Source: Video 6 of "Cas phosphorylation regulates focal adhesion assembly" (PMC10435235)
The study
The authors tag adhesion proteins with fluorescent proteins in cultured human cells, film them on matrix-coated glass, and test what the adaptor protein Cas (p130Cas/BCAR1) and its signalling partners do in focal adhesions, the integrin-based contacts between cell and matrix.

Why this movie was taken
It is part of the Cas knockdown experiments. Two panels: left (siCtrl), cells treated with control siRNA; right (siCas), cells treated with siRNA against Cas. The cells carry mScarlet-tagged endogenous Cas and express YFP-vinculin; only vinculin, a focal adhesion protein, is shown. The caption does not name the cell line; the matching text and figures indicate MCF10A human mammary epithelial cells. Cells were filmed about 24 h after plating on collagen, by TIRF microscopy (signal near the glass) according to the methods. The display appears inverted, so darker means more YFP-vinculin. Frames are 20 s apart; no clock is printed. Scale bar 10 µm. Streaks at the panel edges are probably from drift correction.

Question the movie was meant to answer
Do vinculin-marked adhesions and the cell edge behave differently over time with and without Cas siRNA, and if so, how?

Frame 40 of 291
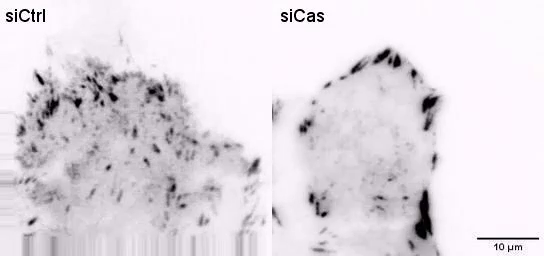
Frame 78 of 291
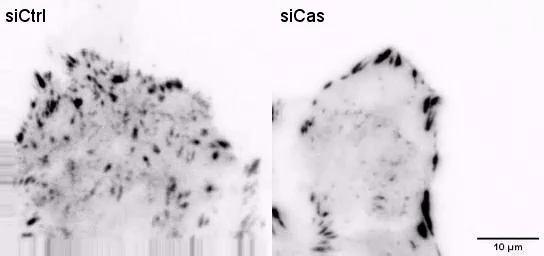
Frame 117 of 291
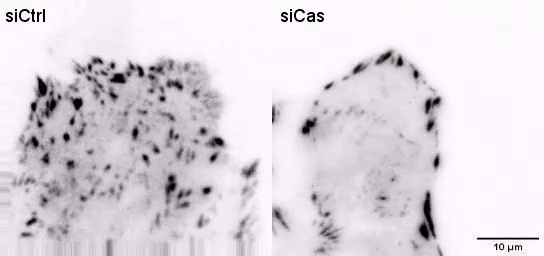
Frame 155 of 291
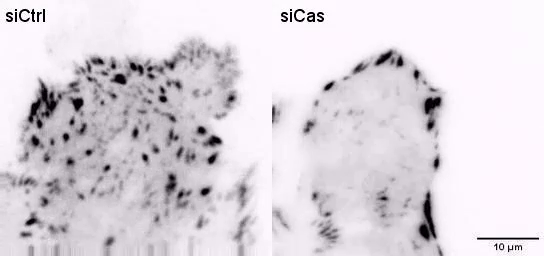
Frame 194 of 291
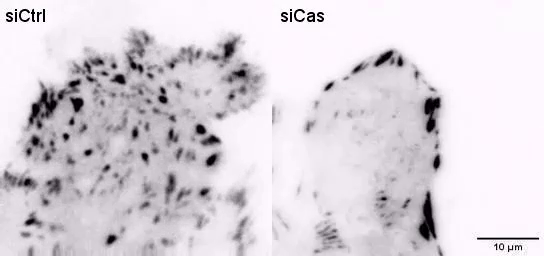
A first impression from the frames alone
Nearby adhesions swap rank: the strong row fades, a weaker neighbour becomes a lasting anchor. Seen: a small spot is recognisable at the inner side of the upper-flank cluster by about frame 40. The more marginal row becomes the strongest structure around frames 66-107. After the front passes, the row breaks up and is nearly gone by about frame 214, whereas the deeper spot strengthens from about frames 123-148, becomes compact and round, and is still present at frame 288 without clear displacement. Established: load affects adhesion growth and survival. Inference: vinculin level at the time the front passes does not predict survival here, and load may be handed from one site to the other. The notes describe the row breaking up but not the opposite fate of this close neighbour.

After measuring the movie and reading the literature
One cell anchor outlives a stronger neighbour
In one control cell a small adhesion 3 µm from a bright edge row keeps growing while the row dissolves, but such reversals were no commoner between neighbours than expected by chance in 7 of 8 tests, so a hand-over of load is not supported.

The event is real, but it is one pair in one cell. A row of vinculin adhesions on the control cell's upper flank and a small spot 3 µm away exchange rank. Row signal peaks near frame 83 (25.8k units) and falls to 2.9k by frame 288; the spot goes from 5.5k to 13.6k. The spot is one continuous track from frame 14 to 288, displaced about 0.6 µm, with sub-pixel drift. Peak pixels clip, so maxima are lower bounds.

Three details change. The spot is older than the row and was brighter until about frame 36-40; it dipped while the row grew, then regrew. The row still holds a fifth of its peak at frame 214. And the file has only 69 distinct images, so at 20 s each (inferred) it spans about 23 minutes and the regrowth takes about six.

Load transfer needs actin and force imaging, which this movie lacks. Its indirect prediction, opposite changes in neighbours, fails: neighbours change slightly alike, and rank swaps match a shuffled null in three of four start times here and in four of four tests in videos 2, 7 and 10. One start time here speaks the other way (11 of 39 pairs, 12% expected), with shared adhesions. Nor is brightness uninformative across tracked adhesions: brighter ones survive moderately better (AUC 0.60-0.75 here, 0.75-0.77 in video 2), though tracker-free correlations are weak in this cell.

The simplest account is that individual adhesions have divergent fates. The row fades as the lobe advances and leaves it 5-6 µm inside. I tested whether being left behind is the cause, and this was not confirmed: marginal adhesions left behind were not lost detectably more often than those whose edge stayed put (for example 6/10 and 6/10; p at least 0.39), and video 2 showed the reverse (3/24 and 6/41 lost against 8/16 and 12/36). What does hold in this cell is that deep adhesions are lost less often (10-12 of 44-49) than left-behind marginal ones (6-7 of 9-11), and that nearly all strong growers are deep. That did not carry over to video 2, so I claim no general rule. Why this spot survived is unknown.

The paper does not discuss this pair; it cites Video 6 for immobile adhesions after Cas depletion, and plots heterogeneous vinculin traces elsewhere. The nearest paper already states that edge-born adhesions either disassemble behind the protrusion or become long-lived, and another separates maturing from non-maturing ones. What remains new is a single anecdote.

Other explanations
1. Local load hand-over, row to spot (about 10%). For: opposite trends 3 µm apart; the spot dips while the row grows and regrows as it fades; excess swaps in 1 of 4 windows here. Against: no excess in the other 3 or in 4 of 4 tests in other movies, no neighbour anticorrelation, and the punctum between them at (163,89) does not take over (5.3k at frame 66, 5.5k at 180, 3.1k at 288). The decisive tests, actin and traction or tension imaging, cannot be run here.
2. Competition for a limited vinculin pool (about 6%). Against: row loses about 23k units, spot gains about 8-9k, while mean cell signal rises 62 to 74 during frames 66-148. Clipping limits this budget.
3. Artefact (about 4%): drift, box placement, saturation or replacement. Against: unbroken track, sub-pixel drift, opposite simultaneous trends.
4. Vinculin level does not predict survival: true of this pair, not of the tracked population. AUC here 0.71-0.75 strict, 0.60-0.70 loose; video 2 0.75-0.77. Against that: tracker-free rank correlations here are weak (0.15-0.46), not significant in 2 of 4 windows, and only 3-8 of the 15 brightest survive (strict linking, which also loses some persistent adhesions).

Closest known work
PMC3136503 (opened), nearest: tracks every paxillin adhesion in fibroblasts by TIRF and states that edge-born adhesions enlarge, then either disassemble at the base of the protrusion or become longer-lived; 63% are born, but only 27% die, within 5 µm of the edge. Same: the two fates. Differs: paxillin, no neighbour pairing. Left as new: only one described neighbouring pair.
PMC8009661 (opened): non-maturing (about 6-7 min) versus maturing (over 15 min) adhesions, with vinculin and traction. Differs: the doomed row here was very bright and the survivor dipped before growing.
PMC4491829 (opened): vinculin tension and adhesion area related in a size-dependent way, with a small metastable population. Tension measured; no neighbours in the passages read.
PMC2535565 (opened): some edge adhesions mature, others turn over rapidly as the lamella boundary advances.
PMC11217342 (opened): microtubule/KANK-driven disassembly of single adhesions; a possible cause, untested here.
PMC4167701, PMC3726642: abstracts only.

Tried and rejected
Replacement of the spot by a new adhesion: rejected. Drift, bleaching, focus: rejected. Repeated images: found, timing corrected. Edge passage as the general cause of loss: tested on request, not confirmed here and reversed in video 2. First tracker runs failed on NaN centroids, rerun in a check. A check returned nothing, rerun as a check. The strict tracker lists some persistent adhesions, e.g. near (76,101), as lost, so loose linking and a tracker-free test were added. A check groups are small (7-15 marginal adhesions each here), the four start times overlap, and p values are uncorrected. Literature searches for neighbour load transfer found no direct match.

